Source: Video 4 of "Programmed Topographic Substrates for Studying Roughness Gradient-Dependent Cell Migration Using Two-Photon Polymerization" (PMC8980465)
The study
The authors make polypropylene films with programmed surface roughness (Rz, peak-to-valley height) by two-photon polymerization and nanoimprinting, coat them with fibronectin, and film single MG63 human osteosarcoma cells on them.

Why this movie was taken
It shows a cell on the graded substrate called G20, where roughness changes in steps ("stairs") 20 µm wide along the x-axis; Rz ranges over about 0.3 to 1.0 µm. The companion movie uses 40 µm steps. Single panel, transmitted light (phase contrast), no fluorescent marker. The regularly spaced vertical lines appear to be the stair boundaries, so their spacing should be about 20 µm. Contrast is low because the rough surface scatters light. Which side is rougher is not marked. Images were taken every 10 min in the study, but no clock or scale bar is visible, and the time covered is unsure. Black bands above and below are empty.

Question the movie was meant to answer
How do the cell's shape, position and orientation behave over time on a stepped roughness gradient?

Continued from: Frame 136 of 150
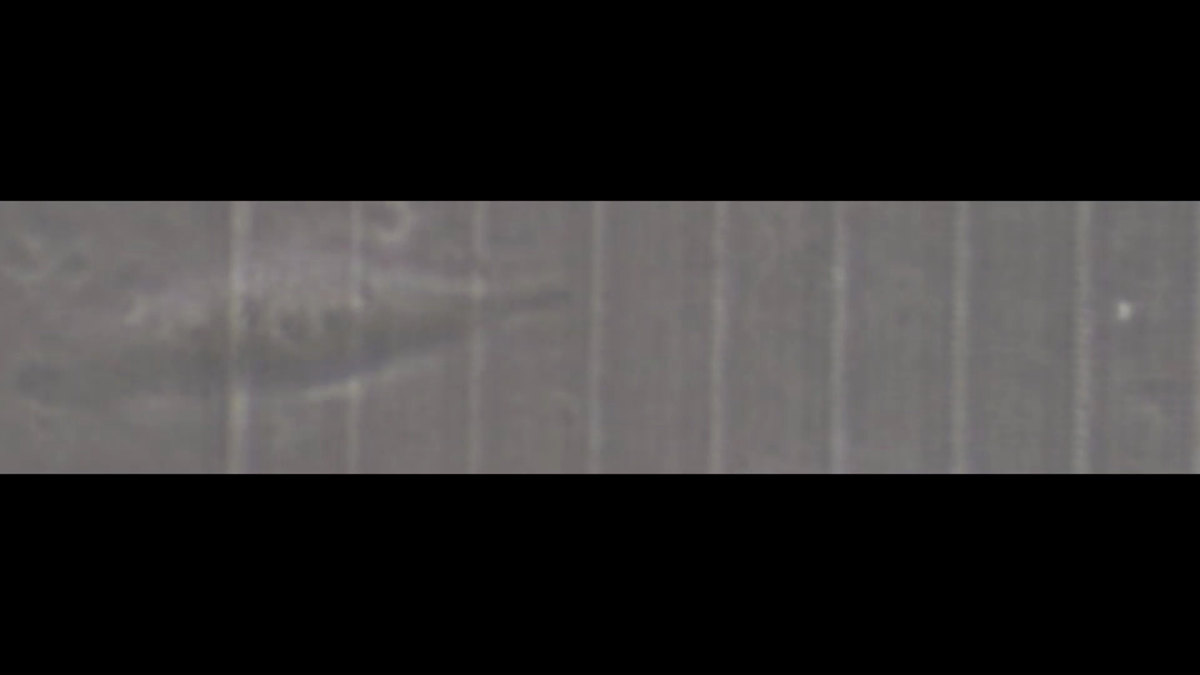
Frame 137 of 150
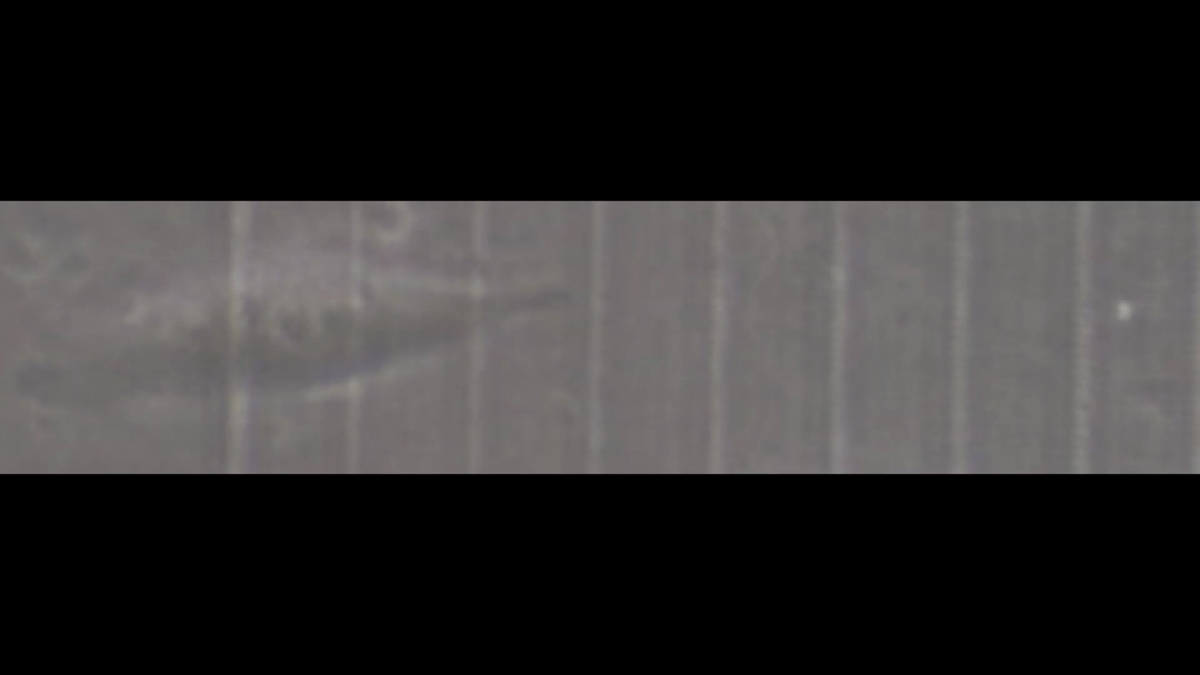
This step adds nothing about the cell, because it is the same picture shown again. The tail tip, the thick body astride the last boundary, the lamella about 37 µm onto the unlined margin and even the granules inside the cell all keep exactly the same places.

In a living cell organelles would normally shift at least a little over 10 min, so this sameness is a held exposure and not a pause in migration. It cannot show whether the cell has stalled, whether its stretched tail is still under myosin II-driven tension, or whether that tail is about to let go. The last real state of the cell remains the one just described: stretched to about 92 µm, with its front beyond the stepped zone and a thin tail still on the stairs.

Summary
A single MG63 cell crawled across the steps by repeated stretch and release. Its lamella advanced, the thick body followed, and the tail held until it let go. This pattern fits actin-driven protrusion, integrin adhesion to fibronectin and myosin II contraction, none of which was labelled. Irregular, abrupt retraction of a narrow trailing edge is typical of fibroblasts (PMC10881163), although here the speed of each release was not resolved.

After an early retraction of its pointed tail (by frame 16), the cell repolarised (31) and stretched from about 58 µm to 105–110 µm (61) behind an anchored rear. By frame 76 the tail had come forward about 35 µm and the cell had shortened to 80 µm. The body then nearly paused (76–106), moving only about 2 µm per picture instead of 10–15 µm, while protrusion probably began beyond the last boundary. The tail moved forward again by 121, and by 136 body and lamella straddled the border.

The movie holds only ten different pictures, each shown for 15 frames and replaced at frames 16, 31, 46 and so on, so frames 137–150 add nothing. Net movement of the cell was about 90–95 µm. If the pictures are consecutive 10 min exposures, they span about 90 min, giving roughly 1 µm/min. That is fast beside the 0.44–0.72 µm/min reported for MC3T3-E1 osteoblasts on gratings (PMC7672072), so the pictures may lie further apart.

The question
The movie answers this partly. Shape cycled between a compact spindle and a long, tailed form (frames 1, 61, 76). Position shifted toward and across the unlined margin, with one near pause (76–106) but without visible reversal of the body or much sideways travel. Orientation stayed within about 10° of the gradient axis: the cell tilted early (16), straightened by 76–106 and tilted again to about 9° (136). The 20 µm boundaries blocked neither front nor body.

It does not show that roughness caused any of this. The rough end is unmarked, the cell was already aligned and polarised at the start, and there is one cell and no flat control in the movie. Intrinsic persistence could explain the same path. In the companion movie with wider steps, a cell also crossed boundaries but turned to lie along a boundary and later obliquely, so alignment with the gradient is not seen in every cell.

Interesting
First, the tail tip often lay within about 3 µm of a boundary (frames 16, 31, 76, 91, 106, 121), though not always (1, 46, 61, 136, at 4–5 µm). Step edges might strengthen or trap rear adhesions. My confidence is low, because a random position would average 5 µm from a boundary and these pictures represent only a few separate anchor sites. Tracking tail dwell positions in many cells with labelled paxillin, against randomised boundary positions, would test it.

Second, the body kept advancing while the rear tip stayed within about 3 µm of one place (16–61), so rear release appears to limit tail movement more than body movement. I am fairly confident of the pattern, but not of its mechanism. Myosin II or calpain inhibition, with traction force imaging on a compliant matched substrate, could test whether contraction or adhesion turnover sets release.

Third, the cell slowed near the border, then crossed with its leading lamella well ahead (91–136). It may have been sensing a changed surface, or simply pausing. Crossing is clear; sensing is a guess. Measuring the margin's roughness and fibronectin, then comparing speed and front dynamics across borders of different roughness, would separate these.

